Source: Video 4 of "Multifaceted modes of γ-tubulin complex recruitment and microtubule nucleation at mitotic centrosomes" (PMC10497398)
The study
The authors combine Drosophila mutations and image larval brain cells to ask how γ-tubulin complexes are recruited to mitotic centrosomes and how microtubules are nucleated there.

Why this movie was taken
It follows growing microtubule ends in a living cnn,grip71,grip163 triple mutant cell during a temperature cycle; a separate movie shows a control cell. Cnn is a centrosome scaffold protein; Grip71 and Grip163 are γ-tubulin ring complex components. The cell is in a dissected, semi-squashed third-instar larval brain on a temperature-controlled chip. Single greyscale panel: EB1-GFP, which marks growing microtubule plus ends. Z-stacks were taken every second and shown as maximum projections. The sample goes from 20°C to 5°C and back to 20°C. The printed clock runs from −114 s to 79 s; warming begins at 0 s. The caption puts the start of cooling at −276 s, before the first frame, so its timing in this file is unsure. A spindle pole with a centrosome lies in the lower half of the cell. Temperature changes move the glass, so focus drifts, notably for about 30 s after warming. No scale bar.

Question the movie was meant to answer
How does the EB1-GFP signal in this mutant cell behave during cooling and warming, and where in the cell is it seen?

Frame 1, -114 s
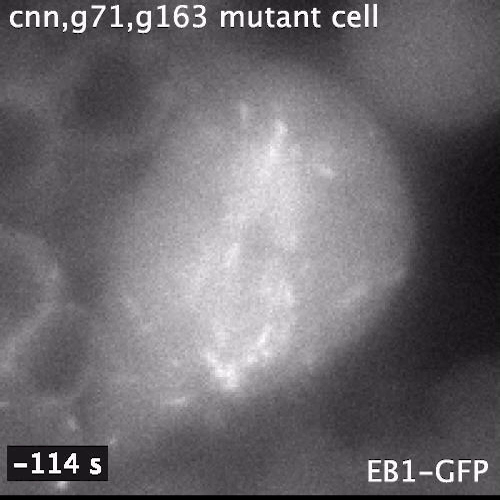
This larval brain cell is in mitosis and, despite lacking Cnn, Grip71 and Grip163, has built a spindle whose microtubules are still growing. EB1 binds the growing plus ends of microtubules and falls off when growth stops, so EB1-GFP reports active polymerisation rather than all polymer. Normally, Cnn helps build the pericentriolar scaffold that recruits γ-tubulin ring complexes, which template new microtubules at the centrosome; Grip71 and Grip163 belong to those complexes. Chromatin and existing spindle microtubules can also promote nucleation in other systems. Cooling should depolymerise dynamic microtubules, and rewarming should then reveal where they restart with most of this machinery disabled.

EB1 now marks an elongated spindle, concentrated at the lower pole, where the centrosome lies near the cell edge, and along streaks running from it into the spindle body. The dimmer patches within the spindle are probably where chromosomes exclude the protein. Short streaks out in the cytoplasm and near the cortex are probably astral or free microtubule ends, and the diffuse haze is unbound EB1-GFP. Such abundant growing ends suggest that cold has not yet taken full effect, despite the caption's earlier cooling time; a single frame cannot show growth speed or direction.

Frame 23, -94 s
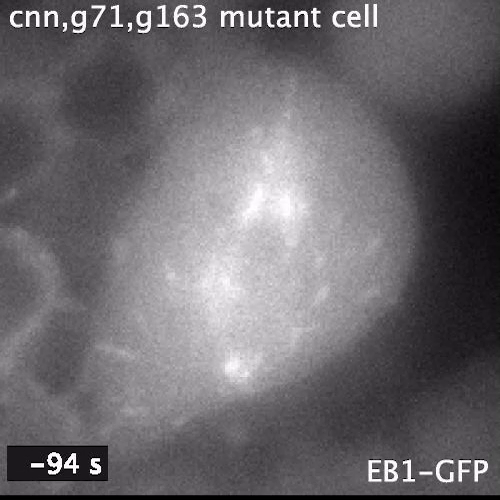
The mutant spindle is still polymerising steadily but is changing where its growing ends are concentrated. Growing plus ends can now be followed: beside the lower pole an astral streak moves continuously outward from about -105 s, and at the far end of the spindle an EB1-tipped line advances toward the opposite cell edge over the same seconds. Both keep a nearly constant pace to about -94 s, so cold has not slowed them, and the spindle sends microtubules outward at both ends. Other short streaks appear and vanish in the cytoplasm.

The streaks fanning from the centrosome into the spindle fade by about -104 s, and by -94 s EB1 forms a compact focus at that pole. Meanwhile, EB1 builds up inside the spindle, first along one side of the upper half, then as two bright patches flanking the dim, probably chromosomal region, with a broader patch lower down. The cell outline and neighbours stay steady until then, so this probably reflects real rearrangement, such as bundles of ends growing toward chromosomes, rather than a new depth.

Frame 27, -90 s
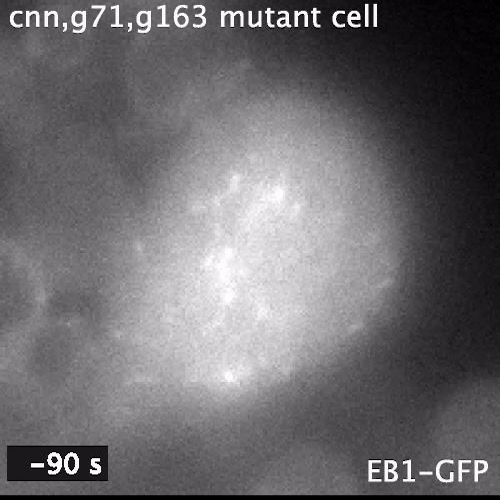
The mutant spindle keeps its growing microtubule ends, including those at the centrosome. The pole's EB1 cluster nearly vanishes at -92 s while several dimmer foci remain in the spindle body; a polar focus is back at the same place by -91 s. The cell margin and neighbouring cells blur or change from -93 s, so this dip is best read as a jump in focal plane, not microtubules collapsing and regrowing within two seconds.

In the plane now seen, EB1 forms a beaded chain along one flank of the spindle, separate foci near its far end and a compact spot at the centrosome. The two bright patches beside the probable chromosomes have given way to this pattern, but a different depth could explain that. Short streaks persist near the cortex, so some ends outside the spindle probably still grow. Because temperature changes move the glass, and the focus had been steady until -94 s, the jump probably marks the start of cooling, though no sustained loss of EB1 yet confirms it.

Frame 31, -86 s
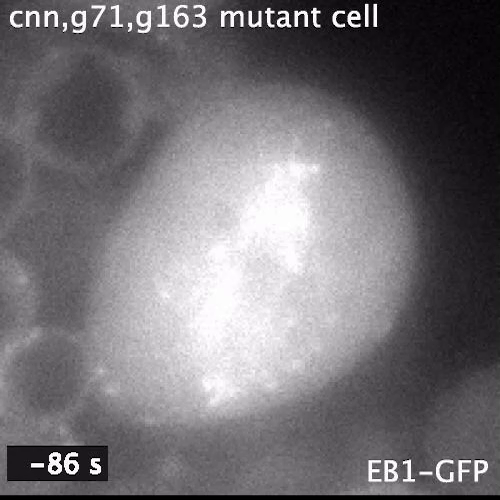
The mutant spindle still holds a dense population of growing microtubule ends, most of them in its body rather than at the centrosome. EB1 fills a broad mass in the upper spindle and a long band down one flank, around a dim pocket that is probably chromosomes, clearest at -87 s. The cell margin and neighbouring cells sharpen as the spindle brightens, so much of this is the spindle's depth coming back into focus, not a burst of polymerisation. Focus is not the whole story: the cytoplasm becomes about a fifth brighter than before the jump although the outline is no sharper than it was then. A GFP variant imaged in HeLa mitochondria dims as it warms (PMC6525231), so falling temperature may be brightening all the EB1-GFP here.

At -87 s a thin EB1 line links the centrosome to the flank band, and fine streaks project from the spindle's far end, so some microtubules probably still span pole and spindle body. By -86 s these lines are no longer distinct, and streaks near the cortex are fainter, while the pole keeps a small, uneven cluster. This might be an early effect of cold, but one second of change amid shifting focus cannot establish it.

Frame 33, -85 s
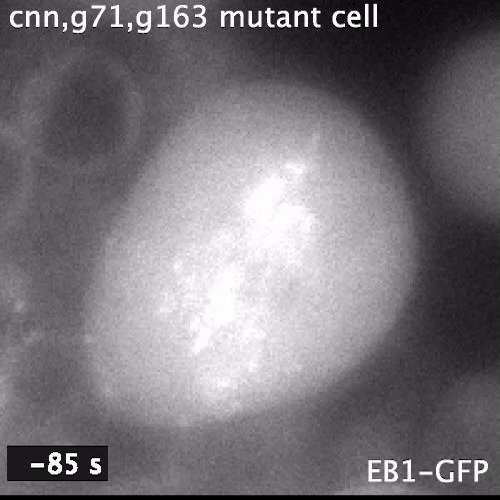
The mutant spindle is still polymerising, and most of what changed in this second reflects a different depth of the same cell rather than microtubules rearranging. A neighbouring cell, absent at -86 s, appears at -85 s, which points to another focus jump. Plus ends typically grow only a fraction of a micrometre per second, too slowly to rebuild a spindle in one second.

At this depth, EB1 marks a two-lobed mass in the upper spindle and an oblique band below, separated by a dimmer, probably chromosomal region. Many small foci flank the band and lie between it and the centrosome, so growing ends are probably spread through this half-spindle. The polar cluster looks softer, but with the focus changed that is not evidence of lost centrosomal growth. A thin EB1 streak still projects from the spindle's far end, weakening my earlier suggestion that fading lines showed an early cold effect. No clear cold response is visible yet.

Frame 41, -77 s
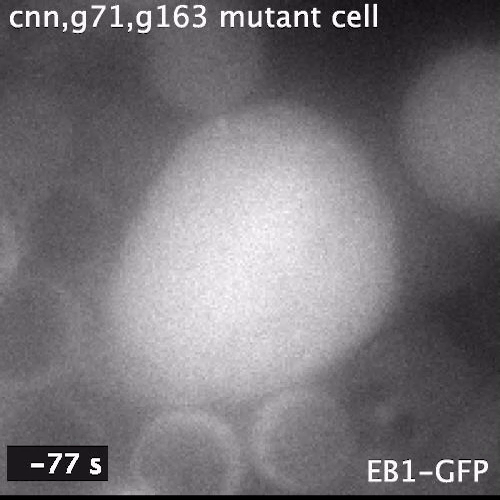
The mutant cell loses most of its EB1-marked spindle over about eight seconds, and much of the early loss is probably cold stopping microtubule growth. From -84 to -81 s the cell outline and the adjoining neighbour barely change, yet EB1 in the spindle body thins from a broad mass to a narrow, faint axial band. Dispersed EB1 fits a protein released from plus ends that stop growing.

The centrosomal foci last longer: a few sharp dots remain at the pole at -80 s, one or two at -78 s, then none. Ends at the centrosome may therefore resist cold slightly longer than those in the spindle body.

The final disappearance is less secure. After -80 s the cell outline shrinks and softens while round neighbouring cells come into view, so by -77 s, when no distinct structure remains anywhere, the spindle and pole may also have left the imaged depth.

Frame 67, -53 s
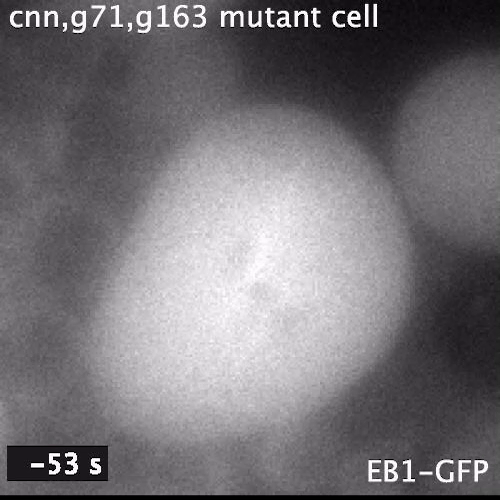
The mutant cell has lost nearly all its growing microtubule ends, now a convincing sign of cold-driven spindle disassembly. The dim, probably chromosomal pockets return at -75 s and again from about -62 s, so the spindle region is imaged again, yet EB1 does not rebuild the broad mass and flanking band seen at -86 s. It stays largely diffuse, as expected when cold stops polymerisation and plus ends release it. No cytoplasmic or cortical streaks are distinct.

EB1 foci reappear sharply at the pole at -75 s, so their absence at -77 s was a focus effect, not final loss. They then dim and thin out, with one or two left until about -68 s. From -62 s, with the same pockets back in view as at -75 s, the pole has none. The centrosome's last growing ends thus outlast the spindle mass by roughly ten seconds before they too stop.

A short axial EB1 band persists beside the pockets, slightly brighter than the cytoplasm on either side. It may mark a few cold-resistant bundles, such as kinetochore fibres, which are known to outlast other microtubules in the cold.

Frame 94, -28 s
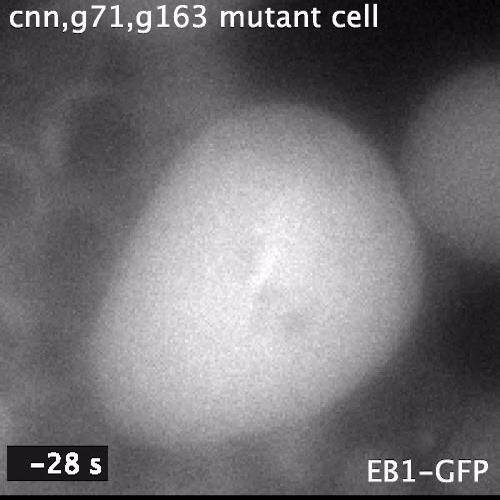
The mutant cell has settled into a cold-arrested state, with EB1 still diffuse and no sign of spindle regrowth. Over these 25 s the probable chromosomal pockets stay in view, shifting only slightly and varying in clarity, yet no broad spindle mass, polar foci or cortical streaks return. Focus is steadier than before, so this strengthens the case that cold has stopped most microtubule growth rather than merely hidden it. The pole's own depth remains uncertain.

The short axial EB1 band persists beside the pockets with little change in place or length. Such stability does not look like a population of advancing plus ends. The band is about 5% brighter than the cytoplasm on both sides, whereas soluble EB1 merely filling a gap between chromosomes should look no brighter than its surroundings. That favours a cold-resistant bundle retaining a little EB1, although the excess is small and EB1 alone cannot identify it. The near-uniform cytoplasm gives a low baseline against which new growth on warming should stand out.

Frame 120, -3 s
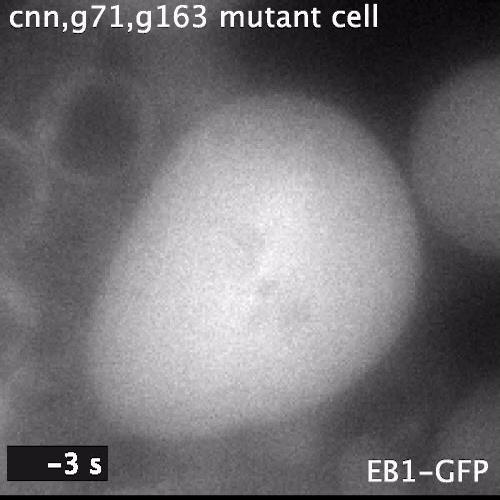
The mutant cell stays cold-arrested right up to warming, with no sign that growing microtubule ends return on their own. EB1 remains diffuse through the cytoplasm from -28 to -3 s, and no polar foci, spindle streaks or cortical streaks appear. Whatever nucleating activity the centrosome and chromosomes retain is therefore not producing detectable growth at 5°C, at least at the depth imaged.

The short axial EB1 band between the probable chromosomal pockets softens and sharpens but keeps its place. It is still distinct at -7 s and weaker at -3 s, a change no larger than its earlier fluctuations, so it does not show a remnant bundle finally dissolving. The pockets stay visible throughout, meaning the chromosome region is still being imaged just before warming. New EB1 foci there could then be compared with this baseline, whereas the pole's depth is still unconfirmed.

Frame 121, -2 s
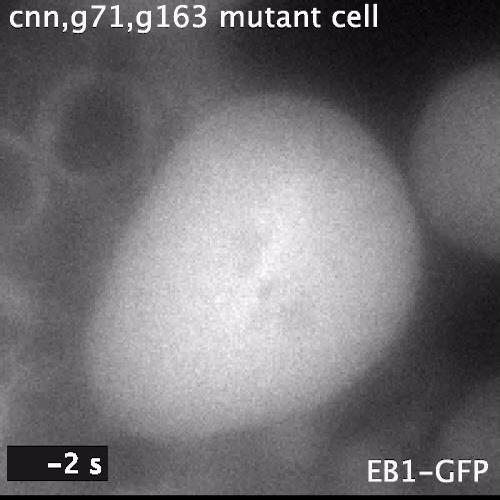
The mutant cell does not visibly change in this second and remains cold-arrested two seconds before warming. EB1 is still diffuse, with no focus at the pole and no streaks in the spindle or near the cortex, so plus-end growth stays below detection at this depth.

The short axial EB1 band keeps its place between the probable chromosomal pockets and looks about as distinct as at -3 s, or marginally clearer. That supports reading its weakening at -3 s as fluctuation rather than a remnant bundle dissolving. It remains slightly brighter than the cytoplasm on either side, which still favours a cold-resistant bundle over a simple gap between chromosomes without proving it.

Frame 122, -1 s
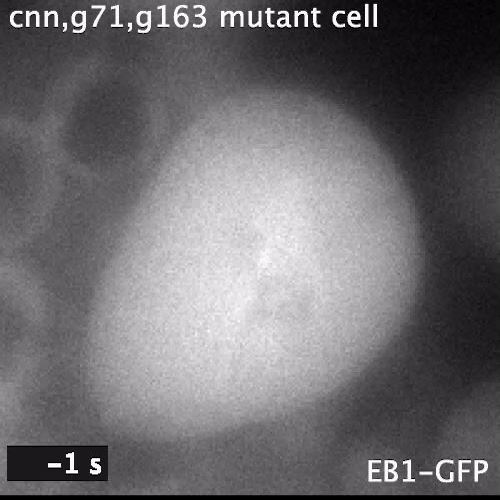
The mutant cell remains cold-arrested one second before the marked start of warming, and it now appears so at a slightly different depth. A neighbouring cell that was plain at -2 s almost vanishes by -1 s, far too fast for a cell to move away, so the imaged depth has jumped. The glass may already be responding to the temperature switch.

At this new depth EB1 is still diffuse, with no polar focus, spindle fibres or cortical streaks, which modestly strengthens the case that growth has stopped rather than been hidden. The short axial EB1 band persists, and the probable chromosomal pocket beside its lower part looks broader, most likely because a different slice of the chromosomes is in view. The focus stability of the cold period has therefore ended, so any EB1 foci after 0 s must be separated from structures merely brought into view.

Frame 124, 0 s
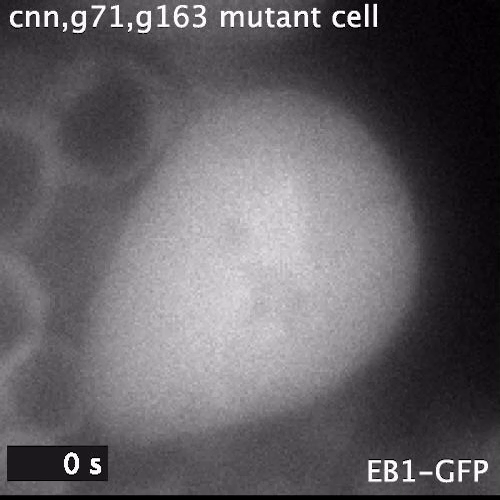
The mutant cell is still cold-arrested at the instant warming begins, and this second changes the imaging conditions rather than the microtubules. EB1 stays diffuse, with no focus at the pole and no streaks in the spindle or near the cortex. The cell dims by about a tenth, one neighbouring cell drops out and others on the opposite side sharpen. The changing neighbours point to moving glass; the dimming may also be the sample warming, since a GFP variant imaged in HeLa mitochondria dims as temperature rises (PMC6525231). Neither indicates EB1 loss.

In the new plane the narrow axial EB1 band is no longer distinct. Broader, soft EB1 patches lie beside the probable chromosomal pockets, one in the upper spindle region and one lower down. These could be soluble EB1 retained around the chromosomes, or remnant bundles seen out of focus. Renewed growth is a poor explanation, because the patches arrive with the focus jump and contain no discrete foci. The band's disappearance likewise does not show that a cold-resistant bundle dissolved.

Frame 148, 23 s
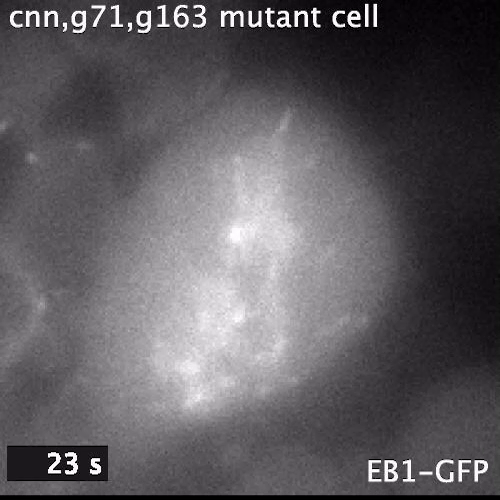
The mutant cell restarts microtubule growth within about a second of warming, at the centrosome and in the spindle almost together. At 1 s faint EB1 foci stand out at the pole, near the far end and beside the chromosomes, where the cold band lay. At 2 to 3 s the foci flanking the chromosomes become the brightest while the pole shows a small, soft cluster. The pole then fades as the whole cell blurs from 4 to 7 s and is bright again at 8 s, so that gap is a focus effect, not late centrosomal growth.

From 8 to 19 s, EB1 spreads along the spindle from the chromosomal region: one mass lies toward the centrosome, thin lines run to the far end, and another follows one flank to the cell edge beside the pole. This suits plus ends growing from chromosome-associated microtubules, as kinetochore-driven regrowth does in fly cells (PMC9323100), or from cold-resistant remnants. At the pole, EB1 opens into a V by 12 s; its arms lengthen and one separates by 19 s, like a near-synchronous burst of ends leaving the centrosome. Centrosomal growth thus survives without Cnn, Grip71 and Grip163, perhaps through tubulin-concentrating Msps, which stays at centrosomes in cnn mutant embryos (PMC11804907).

By 23 s EB1 is softer and patchier.

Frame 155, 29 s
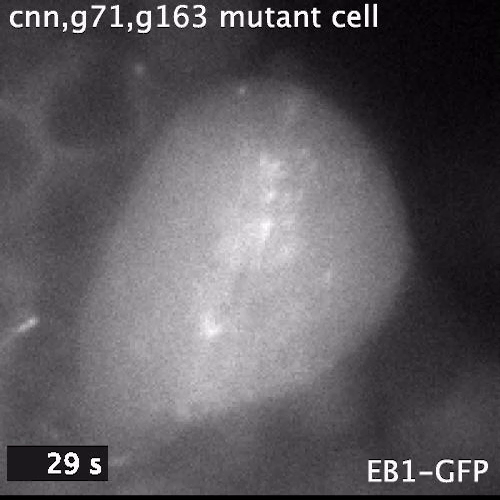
The mutant cell keeps rebuilding its spindle, with growth around the chromosomes and at the centrosome beginning to join up. At 24 s, a thin EB1 line runs along one flank and hooks around a dim, probably chromosomal pocket, so plus ends are probably growing alongside chromosomes. By 25 to 26 s, EB1 forms an almost continuous path from the pole into the spindle body, and short streaks spread from the pole along the nearby cell edge, probably astral ends. These details support reading the softness at 23 s as blur rather than flagging growth.

The polar cluster then disappears by 28 s, but the cell outline sharpens and a bright streak appears in a neighbouring cell, so this is most likely a focus jump. The compact focus left in the lower spindle lies where the inner part of that path was, so it is probably bundled ends rather than the centrosome. Above it, a chain of axial foci shows that growth persists in the spindle body.

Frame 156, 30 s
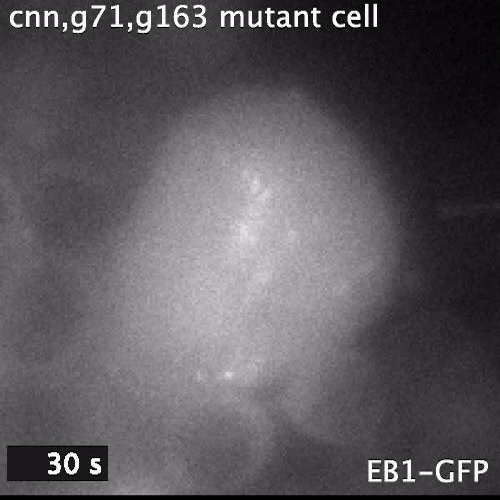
The mutant centrosome still has growing microtubule ends beside it 30 s into warming. A sharp EB1 dot with fainter foci on either side reappears at the lower cell edge, where the pole lay before. This supports reading its loss by 28 s as a focus effect, not a halt in centrosomal growth. The flanking foci are probably astral ends or ends leaving the centrosome.

The imaged depth has clearly jumped again: the streak in one neighbouring cell vanishes, a rounded neighbour appears below the pole, and the cell outline shrinks. The compact EB1 focus in the lower spindle disappears in the same second, too fast for microtubules to have carried it to the pole. The two are therefore probably separate structures at different depths, as expected in a tilted spindle. Axial EB1 foci persist in the upper spindle, so growth there continues, but their altered pattern cannot be read as rearrangement.

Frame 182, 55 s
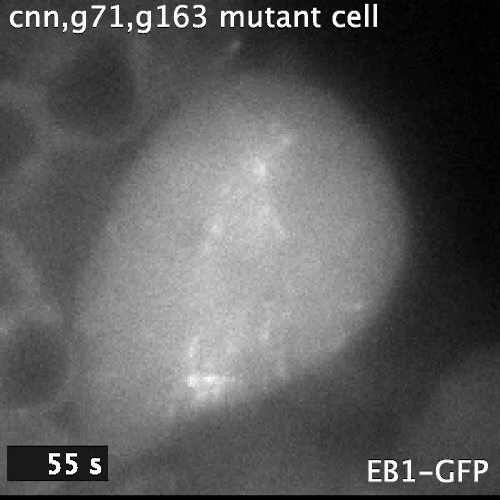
The mutant cell sustains growth at both the centrosome and the spindle body well after the first burst on warming. Neighbouring cells stay in view from 34 s onward, so focus is steadier and the polar signal is easier to trust. EB1 foci lie beside and inward of the pole by 34 to 36 s and gather into a cluster by 37 s; it is strongest and branched at 46 s, softens at 51 s with a small focus shift, then brightens by 54 to 55 s as a short bar along the cell edge with streaks pointing into the spindle. New ends are therefore probably still leaving the centrosome.

From 36 to 45 s a beaded EB1 line along one flank lengthens from the upper spindle toward the cell edge beside the centrosome, briefly forking near its tip. Its plus ends grow toward that pole's side, so these microtubules probably began near chromatin or the far pole rather than at the centrosome. It breaks into fragments by 46 to 47 s, when a second beaded line marks the opposite flank. From 52 s EB1 arms diverge from a focus in the upper spindle, around a probable chromosomal region, perhaps reflecting gathering of microtubules toward the far pole. Faint cortical streaks also persist.

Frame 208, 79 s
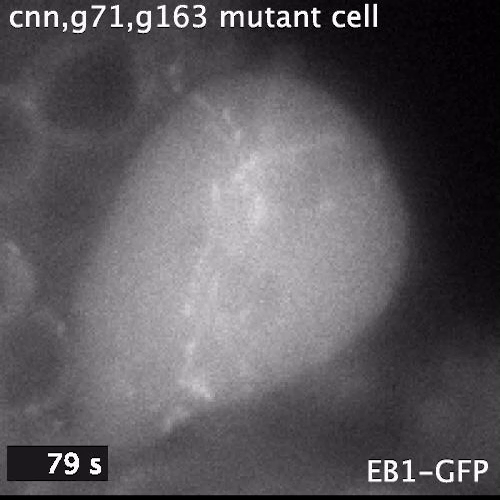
The mutant cell grows microtubules from both ends of its spindle, and the far end is clearly behaving like a pole. Between 66 and 70 s an EB1 line runs from the upper focus toward the cortex; by 75 s three arms radiate from this region, and by 79 s two reach farther toward the cell edge, as expected of plus ends growing outward. This strengthens the idea of a second pole, built around a centrosome or from gathered, chromatin-nucleated microtubules; EB1 alone cannot tell which.

The known centrosome stays bright into the low 60s, then EB1 foci lie along the adjacent cell edge, forming a sharp streak at 66 to 67 s, probably astral growth. At 74 s a beaded EB1 line joins the pole to the upper spindle along one flank. The pole's near-absence at 75 s coincides with changing neighbouring cells, so focus probably hides it, and the same shift may have helped reveal the far array. By 79 s the polar cluster and the beaded flank line are both visible again, suggesting growth along a rebuilt bundle. Centrosomal and spindle growth thus both persist without Cnn, Grip71 and Grip163.

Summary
The dividing cell continuously nucleates and extends microtubules; EB1 rides growing plus ends and becomes diffuse when growth stops. Despite lacking Cnn, Grip71 and Grip163, the cell begins with an EB1-rich spindle and a centrosomal focus (-114 s), and until -94 s ends visibly grow outward from both ends of the spindle. A focus jump at -93 to -92 s, followed by brightening of the whole cell, probably marks the start of cooling. EB1 remains abundant in the spindle at -85 s, then thins by -81 s in a nearly steady plane; polar foci last until about -68 s. With the same probable chromosomal pockets in view at -75 s and from -62 s, the spindle mass stays gone and the polar foci disappear, so cold probably stopped most growth. EB1 then stays diffuse until warming, except for a short axial band. Microtubules without growing ends would be invisible, so EB1 cannot prove complete depolymerisation; in the companion movie of another mutant cell, the microtubule marker Jupiter-mCherry fades only gradually in the cold. Growth resumes at the pole, near the far end and beside the chromosomes at 1 s. From 8 to 19 s, EB1 spreads from these sites, and by 25 to 26 s they nearly connect. Growth continues to 79 s, when the far end also organises a radiating array. Chromosomal and centrosomal nucleation probably cooperate, but EB1 does not identify their nucleators.

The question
During cooling, EB1 leaves the spindle and then the centrosome and becomes largely diffuse; warming restores growing ends at the centrosome and around the probable chromosomes almost at once, later along the spindle and near the cortex. The movie answers clearly that centrosomal growth restarts in this mutant cell: faint polar foci appear at 1 to 3 s, are blurred from 4 to 7 s, are bright at 8 s and form a V by 12 s, with the cluster present again at 46 and 79 s. It cannot rank which site restarted first, because foci appear together at one-second sampling while focus moves. In the control movie both centrosomes flare intensely by 1 s and outshine the spindle; here the pole is faint at first and the chromosome-side foci are brighter at 2 to 3 s. That suggests weaker or slower centrosomal recovery, but it is one cell of each and focus differs. The caption's cooling time (-276 s) is three times the -92 s at which focus jumps here, and the control's -54 s is three times its own jump at about -18 s, so captions or clocks may be scaled differently and absolute times and rates need care.

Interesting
First, the spindle restarts as fast as the centrosome, and its chromosome-side foci soon outshine the pole. Chromosomes or kinetochores may nucleate strongly, or cold-resistant stubs may resume growth, since one focus lies where the cold band was. Early restart at both sites is fairly secure; relative strength is low confidence given focus drift. Image tubulin, histone and a centriole marker with faster focus correction, and deplete augmin or perturb the Ran pathway.

Second, a short axial EB1 band survives from about -62 to -1 s, roughly 5% brighter than the cytoplasm beside it. That favours a cold-stable bundle over soluble EB1 in a gap between chromosomes. Its presence is fairly secure, its identity is not; a tubulin and kinetochore label, or fixation in the cold, would distinguish them.

Third, the far end also behaves like a pole. A line grows outward from it before cooling, a focus appears near it at 1 s and a radiating array by 75 s. It may hold a second centrosome, or be assembled by gathering spindle microtubules. Confidence is low because it drifts in and out of focus; a centriole marker, Spd-2 and γ-tubulin imaging across many cells would test this.

